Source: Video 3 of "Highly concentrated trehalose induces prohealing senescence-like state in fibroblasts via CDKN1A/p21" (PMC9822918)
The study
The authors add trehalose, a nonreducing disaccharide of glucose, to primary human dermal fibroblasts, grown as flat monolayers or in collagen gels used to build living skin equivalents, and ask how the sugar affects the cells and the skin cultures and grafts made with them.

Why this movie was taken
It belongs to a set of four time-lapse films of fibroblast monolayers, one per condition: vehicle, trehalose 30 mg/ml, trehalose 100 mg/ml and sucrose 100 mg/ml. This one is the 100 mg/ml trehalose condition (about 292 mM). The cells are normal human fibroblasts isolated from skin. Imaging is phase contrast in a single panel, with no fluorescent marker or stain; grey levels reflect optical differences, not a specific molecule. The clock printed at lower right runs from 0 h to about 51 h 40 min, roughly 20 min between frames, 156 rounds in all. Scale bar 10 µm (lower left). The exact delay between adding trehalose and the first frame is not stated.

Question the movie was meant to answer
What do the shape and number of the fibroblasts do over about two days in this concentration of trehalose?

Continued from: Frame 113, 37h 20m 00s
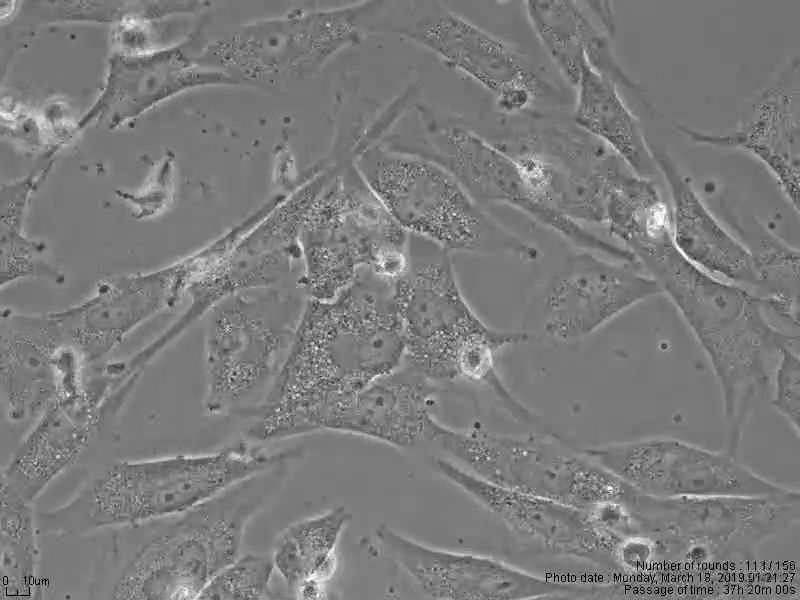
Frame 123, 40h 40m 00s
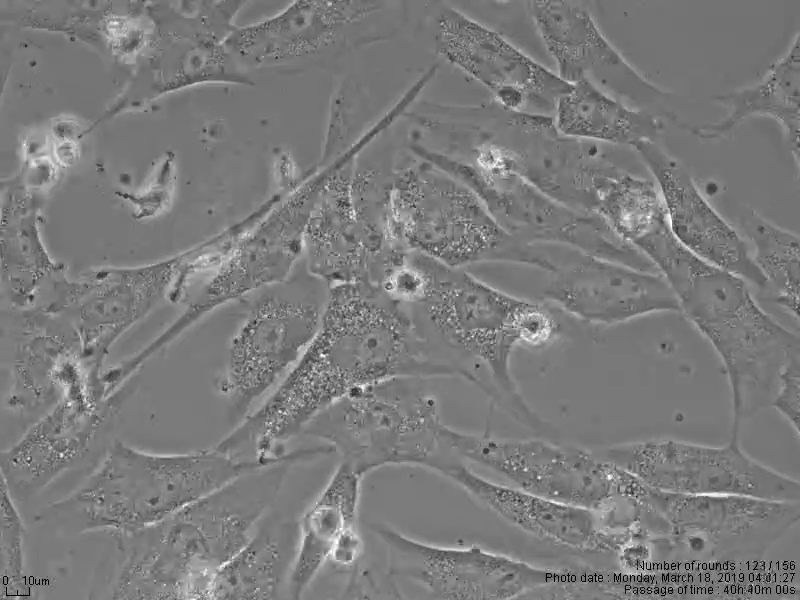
The central fibroblasts are knitting into a tighter sheet by advancing and re-anchoring. From about 39h the flat cell on the far side of the gap and the granular cell carrying the bright remnant extend toward each other, reducing the space to a narrow lens. The flat cell elongates and its granules fade, as expected if it thins while spreading. The remnant rides along and stays at its carrier's outer rim, which favours a surface attachment over full engulfment.

Contacts are still being exchanged. The big granular cell parts from the one beneath it along a bright seam, while the small bottom cell, bearing two bright bodies, reaches up to the band by 40h40m. At upper right, a cell settles flush against its neighbour with straight borders, suggesting tension across a shared contact.

Coarse granules crowd around nuclei in the central cells, consistent with, but not proving, lysosomal or autophagic loading. The right-hand cluster's bright mass loosens into a broad granular patch, through breakdown or respreading. I see no clear division.

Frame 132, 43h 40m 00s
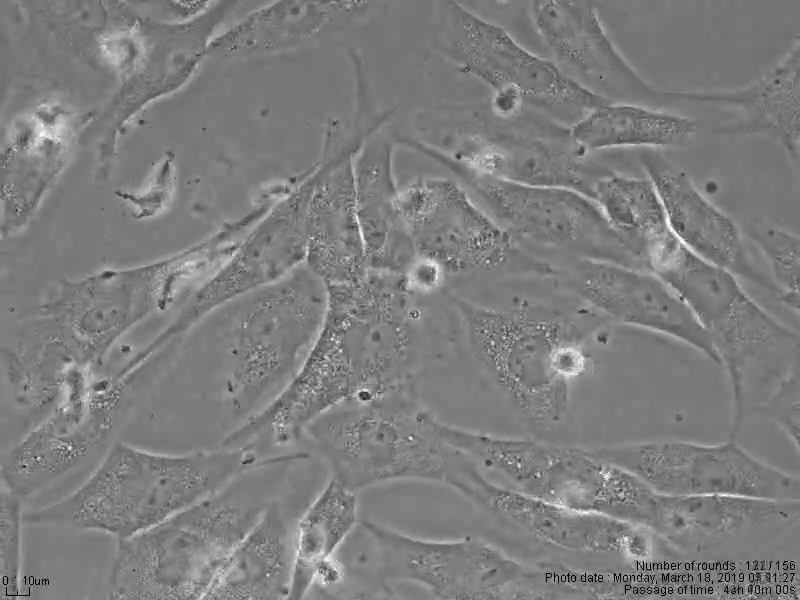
The central fibroblasts have stopped simply tightening: they are releasing old attachments while spreading and shifting position. The cell carrying the bright remnant loses its long lower tail by about 42h40m and flattens into a broad shape with granules around its nucleus. The remnant still rides at its rim, which further favours surface attachment. The flat cell across the gap withdraws its long tip and narrows, so the earlier closure involved reversible contact.

Retraction is widespread. A left-edge cell breaks from the lower network by about 42h and gathers beneath the lobed remains, and the central spindle's long upper process shortens sharply between 42h40m and 43h20m. Adhesion release under actomyosin tension would explain both. The straight-bordered upper-right cell also pulls free of its neighbour and elongates.

In the right-hand cluster, the granular patch resolves into a compact cell and a bright body that moves down the neighbour's edge, so I had probably merged a live cell with a remnant. I see no clear division.

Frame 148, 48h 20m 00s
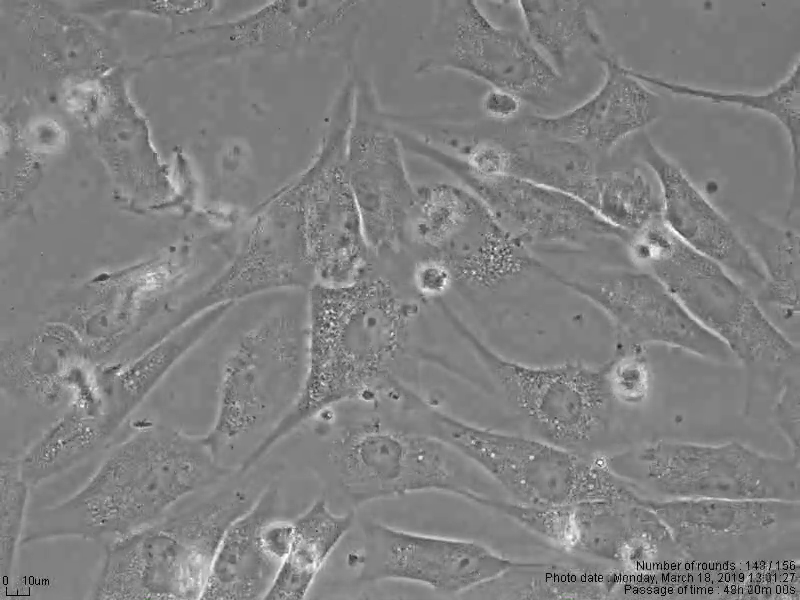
The surviving fibroblasts are crawling over the remains of dead neighbours and dragging some along. The upper-left cell advances to the old crescent by about 45h20m and spreads around it by 46h20m. By 48h20m the crescent is bent and drawn out at its rim, so after some 38 hours fixed in place it is almost certainly a passive remnant. A small bright body near the central group's edge also shifts to join it. Contact is clear; engulfment is not. The left-edge lobed remains loosen into separate round bodies, consistent with fragmentation.

The remnant-carrying cell pulls into a triangle with taut concave edges, and its cargo ends at a short outer process, further favouring surface attachment. Actomyosin tension probably also straightens the big granular cell's edge as the flat cell beside it withdraws, reopening their gap.

At upper right, a spindle broadens into a polygon linked by a thin process to the edge cell. Adhesion and protrusion therefore persist at 48 h, still with no clear division.

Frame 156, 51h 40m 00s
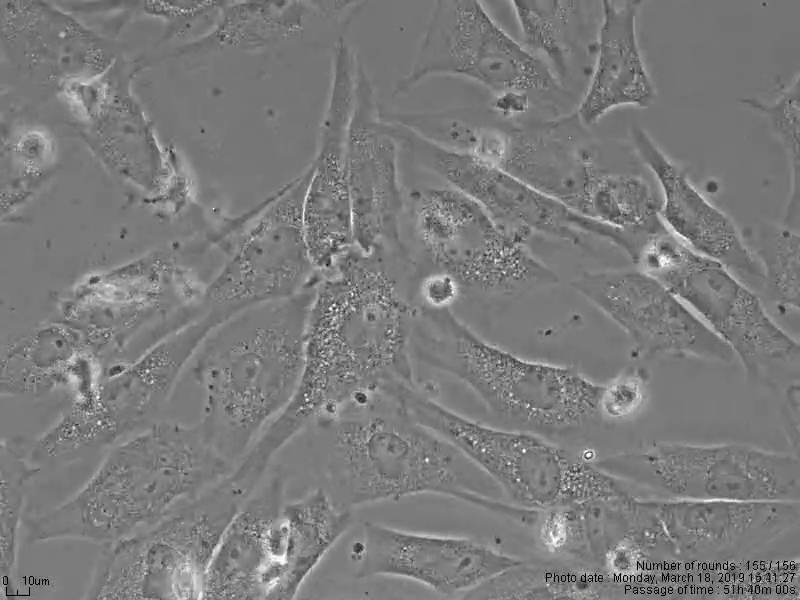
The surviving fibroblasts end the film still exchanging contacts and moving cell debris. At upper right, the thin process joining the polygonal cell to the edge cell parts by about 50h20m. Its edge-side stump shortens and the polygon gathers into a compact, concave-sided cell, as expected when actomyosin tension outlasts a weak contact. The flat cell beside the big granular cell does the reverse, spreading until it closes their gap again.

The small bright body I had joined to the crescent leaves it after 50h and travels over the central group's thin margin toward the granular cells at left. Rearward actin flow could carry it on the cell surface, though uptake or passive drift remains possible. The other carrier lengthens with its remnant still at its tip.

Apart from the ambiguous parting of one spindle into two cells at 13h, I saw no sign of division in about 52 hours. Broad, granule-rich survivors after scattered deaths suggest, but do not prove, growth arrest. By this hour the sucrose field holds only shrunken remnants and the vehicle field is packed with aligned spindles, so survival as broad, crawling cells is not what this much sugar does in general; it probably depends on trehalose.

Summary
Dermal fibroblasts hold a sheet together by balancing adhesion and protrusion against actomyosin pull. At 0 h they form elongated, touching streams. By 5h40m the cells have retracted and the network has split into islands, probably because contraction outlasted adhesions weakened by hyperosmotic stress; equimolar sucrose does the same, faster. From about 7 to 15 h most cells repolarize, spread and reconnect, as expected if they recover volume, though volume was not measured.

One cell contracts at 12 h and breaks into lobes by 13h40m, and about six collapse around 16h20m to 17h. Later collapses come singly, at 18h40m, 22h and 25h20m. Rough surfaces and the lack of respreading daughters favour death for several, but some bright masses fade or may respread.

From 27 h survivors rebuild a network, and by 37h20m central cells have crawled together as broad cells with conspicuous granules around their nuclei. To 51h40m they keep exchanging contacts and dragging remnants, so motility outlasts the losses.

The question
This movie answers partly. Shape is clear: streaming, elongated fibroblasts (0 h) retract into separated cells (5h40m), then many become broader, flatter and more granular (37h20m, 51h40m), though spindles persist. Cells cover very roughly three quarters of the field at the start, half at 10h40m and two thirds at the end, a regain that comes from spreading at least as much as from number; focus makes these figures approximate.

Number is less certain. No clear division is seen; one spindle becomes two cells at 13 h without a rounded stage, which is likelier separation than mitosis. Several cells probably die (17h, 26h20m), and open ground remains at the end. Cells were not counted, and crawling across the field edge could hide losses or gains. At 20 min sampling, divisions could also be missed.

The companion films, one field each and starting at different densities, narrow the cause. Vehicle cells become a dense sheet of aligned spindles, and cells in 30 mg/ml trehalose also stay a spindle sheet. In 100 mg/ml sucrose the cells retract within 3 h, most are condensed or ragged by 15 h, and they do not recover. Early retraction is therefore shared with sucrose, while recovery and survival are seen only with trehalose. The film fits suppressed proliferation with partial survival; it does not prove growth arrest, and because the sucrose cells die, it cannot say whether non-division comes from osmolarity or from trehalose.

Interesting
1. Several separated fibroblasts collapse nearly together around 16h20m to 17h, while neighbours keep crawling; vehicle and sucrose fields show no matching burst. They may share a stress threshold, or this culture may have been disturbed. I am fairly sure of the clustering in time, unsure of the cause. Test: replicate fields with caspase and membrane-integrity reporters, plus a medium-change control.

2. Late granule load differs between neighbours: coarse around some nuclei, sparse in adjacent flat cells (37h20m, 51h40m). This could reflect uneven lysosomal or autophagic loading, since trehalose activates TFEB, a master regulator of lysosomal pathways, in other cells (PMC5303831), or differences in cell thickness. Confidence is moderate for the difference, low for its identity. Test: LAMP1, LC3 flux and lipid dyes, with labelled trehalose and cell-height measurement.

3. Survivors carry remnants for hours. The cell that rounded at 18h40m stays nearly in place until about 27h, becomes attached to a neighbour by 27h40m, and rides at that cell's rim to the end, about 35 µm of it between 34h20m and 37h20m. Surface tethering looks likelier than engulfment, so clearance may be slow or incomplete. Confidence is high for transport, moderate for tethering. Test: pH-sensitive debris labels, confocal sections, and phosphatidylserine blockade.

